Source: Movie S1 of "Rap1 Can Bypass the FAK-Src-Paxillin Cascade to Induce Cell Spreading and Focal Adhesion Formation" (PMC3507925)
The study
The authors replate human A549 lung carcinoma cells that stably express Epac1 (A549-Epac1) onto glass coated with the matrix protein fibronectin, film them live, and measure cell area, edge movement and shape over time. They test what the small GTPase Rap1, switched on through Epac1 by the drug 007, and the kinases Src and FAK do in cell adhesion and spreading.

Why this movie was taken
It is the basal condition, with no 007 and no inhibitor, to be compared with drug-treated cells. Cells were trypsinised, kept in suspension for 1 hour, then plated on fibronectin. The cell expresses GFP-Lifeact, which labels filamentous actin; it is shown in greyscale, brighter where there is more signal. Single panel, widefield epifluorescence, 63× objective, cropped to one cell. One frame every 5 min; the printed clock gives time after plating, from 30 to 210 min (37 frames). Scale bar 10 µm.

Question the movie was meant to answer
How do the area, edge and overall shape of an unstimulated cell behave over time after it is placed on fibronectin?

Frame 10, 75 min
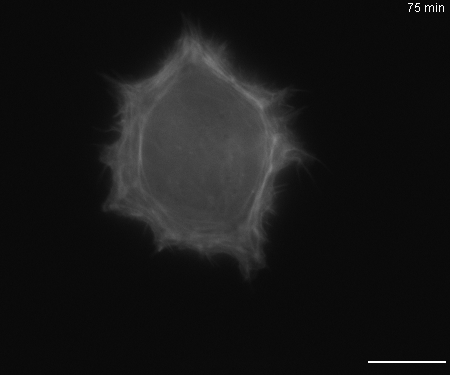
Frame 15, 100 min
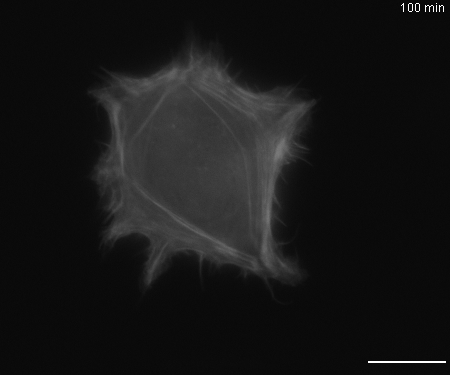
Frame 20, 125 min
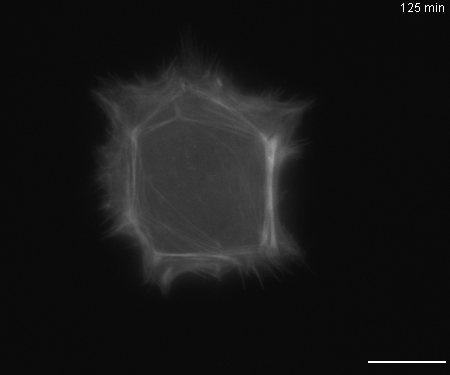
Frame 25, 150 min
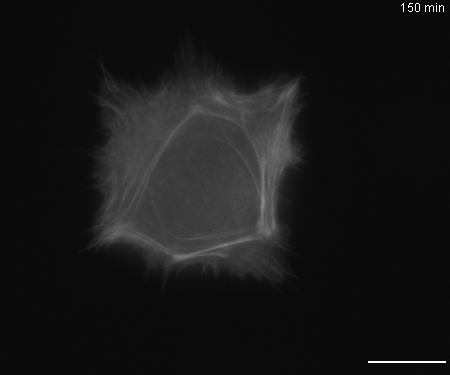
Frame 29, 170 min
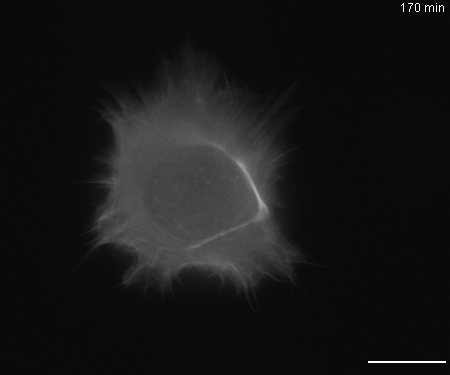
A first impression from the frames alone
The same apex site is refilled and emptied repeatedly, roughly every 15-25 min, for about two hours. Frames: the cell extends lamella at the top at about 65-90, 110-115, 130-140, 155, 170 and 185 min and withdraws in between; the earlier notes add a further refilling at 205 min. By eye the successive tips lie along nearly the same line, with about a micrometre of sideways scatter, although the actin frame beneath is rebuilt several times. Established: protrusion-retraction cycles occur in spreading cells, and residual fibres can guide daughter-cell re-spreading. Inference: the site holds a memory, such as surviving retraction fibres, leftover integrin contacts or a fibronectin-rich patch, combined with a slow excitable or tension-driven cycle. A regular rhythm is less certain than reuse of the site, because 5 min sampling gives only a few points per cycle. The notes treat these events one by one and do not discuss their recurrence or spatial precision.

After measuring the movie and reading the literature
Cell corner refills repeatedly; thin fibres remain
In one filmed cancer cell, the same corner is pushed out and pulled back at least five times in about two hours, and a faint fan of thin actin fibres remains there in between; whether the fibres cause the reuse was not tested.

Whether the fibres cause what follows could not be tested: nothing was cut, and neither adhesions nor matrix were labelled. What is seen is this. One lung carcinoma cell spreading on fibronectin pushes a thin pointed sheet from its top corner, withdraws it, and does so again at the same spot. Five refills after 100 min (110, 135, 155-160, 185, 205 min) survive every threshold and box; of the eight peaks first detected, 70 and 90 min belong to a nearly continuous occupation and 170 min is doubtful.

The position is precise: a tip at 96-98 degrees in 30 of 30 frames, 0.37 µm sideways scatter, 2 µm in and out. Five other corners also recur but wander by 1.1-1.9 µm, and neighbouring angles have almost as many excursions. Reuse of corners is thus general in this cell, and the apex is its tightest example. The rhythm is not established: interval regularity gives p=0.02, but the spectral peak 0.057 and the autocorrelation 0.35.

When the sheet withdraws, a faint fan of actin fibres remains. In 5 of 5 refills tested, 63-92% of the new area lay within the previous fan; only three of these started from a true trough, and the comparison was not matched for distance from the edge. Counting against a fixed scaffold, single fibres do not correlate well from one empty frame to the next: three of six pairs align within a pixel but weakly, three only after a 3-pixel shift. Near the cell the line drops below threshold at 180 and 195 min. The fan persists, the individual fibres perhaps not. Refills also shrink and reach less far.

The likeliest account is ordinary protrusion-retraction templated by surviving attached fibres. A sticky matrix patch, or corner geometry, could give the same pictures. Drift and whole-cell pulsing do not explain it.

Of five other movies, one basal cell (S3) partly repeats the reuse of a site, in three spells within about a micrometre. The 007-treated cell lacks large cycling but has persistent tips; the PP2-treated cell barely spreads; two movies were too coarse.

The source paper reports protrusion and retraction as population averages; I found nothing on site reuse or fibres. The nearest known result is sheet cycling beside adherent filopodia (PMC4167701); what is left as new is the slower, two-hour reuse of one corner in one cell.

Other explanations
1. Fibronectin-rich or sticky patch under the apex (about 22%; may act with fibres). For: position fixed in the lab frame; the paper discusses ligand-dense sites in anisotropic spreading. Against: shrinking reach, weakly. Matrix not imaged, so not excluded.
2. Cell geometry, corners favour protrusion (about 10%). For: five other corners recur, and tips persist under 007 too. Against: the frame's apex moves and is rebuilt while the tip line holds.
3. Local clock of 20-25 min (about 10%, not exclusive of the others). For: CV 0.17, p=0.02. Against: spectral p=0.057, autocorrelation p=0.35, few samples per cycle.
4. Focus, stage or whole-cell pulsing (under 3%). Apex fill vs total area r=-0.05, vs the rest r=-0.41; background constant. Focus or rounding changes at 160-175 min spoil the 170 min event.
5. Random edge noise: unlikely for position (30 of 30 frames, 0.37 µm), not excluded for timing.

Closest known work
PMC4167701 (Hu 2014; opened), nearest: fibroblasts on fibronectin; lamellipodium advances along adherent filopodium shafts and cycles beside them. Differs: about 1 min and 1.3 µm cycles, filopodia adhesions lasting over 10, some over 20 min, integrin imaged. Left as new here: one A549 corner reused over two hours at 15-25 min spacing with sub-micrometre lateral scatter.
PMC7614879 (Ganguli 2023; opened): retraction fibres as memory of shape guiding respreading; mitotic, once per division.
PMC8257581 (d'Alessandro 2021; opened): footprints attract migrating cells to visited ground; whole-cell scale.
PMC2639383 (Johnston 2008; opened): repeated filopodia/lamellipodia cycles in spreading cells, static-tip definition of retraction fibres; Arp2/3 patches in filopodia did not grow into lamellipodia, which is mild evidence against fibres seeding sheets.
PMC8942371, PMC10724141 (abstracts only): Rac/Rho timing of protrusion-retraction cycles.

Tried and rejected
Strict periodicity: mixed against AR(1), not claimed. Whole-cell pulsing: no positive correlation. Rigid single-fibre persistence: not shown. S3 filled-mask analysis: discarded, outline gaps broke the masks (areas jump 16-234 µm²); replaced by rightmost outline point. Separate refills at 65-95 min: rejected, mostly filled. Apex as the only recurrent corner: rejected. Persistent sites as a basal-only trait: rejected, S2 has them. Not run: distance-matched null for the fan overlap.

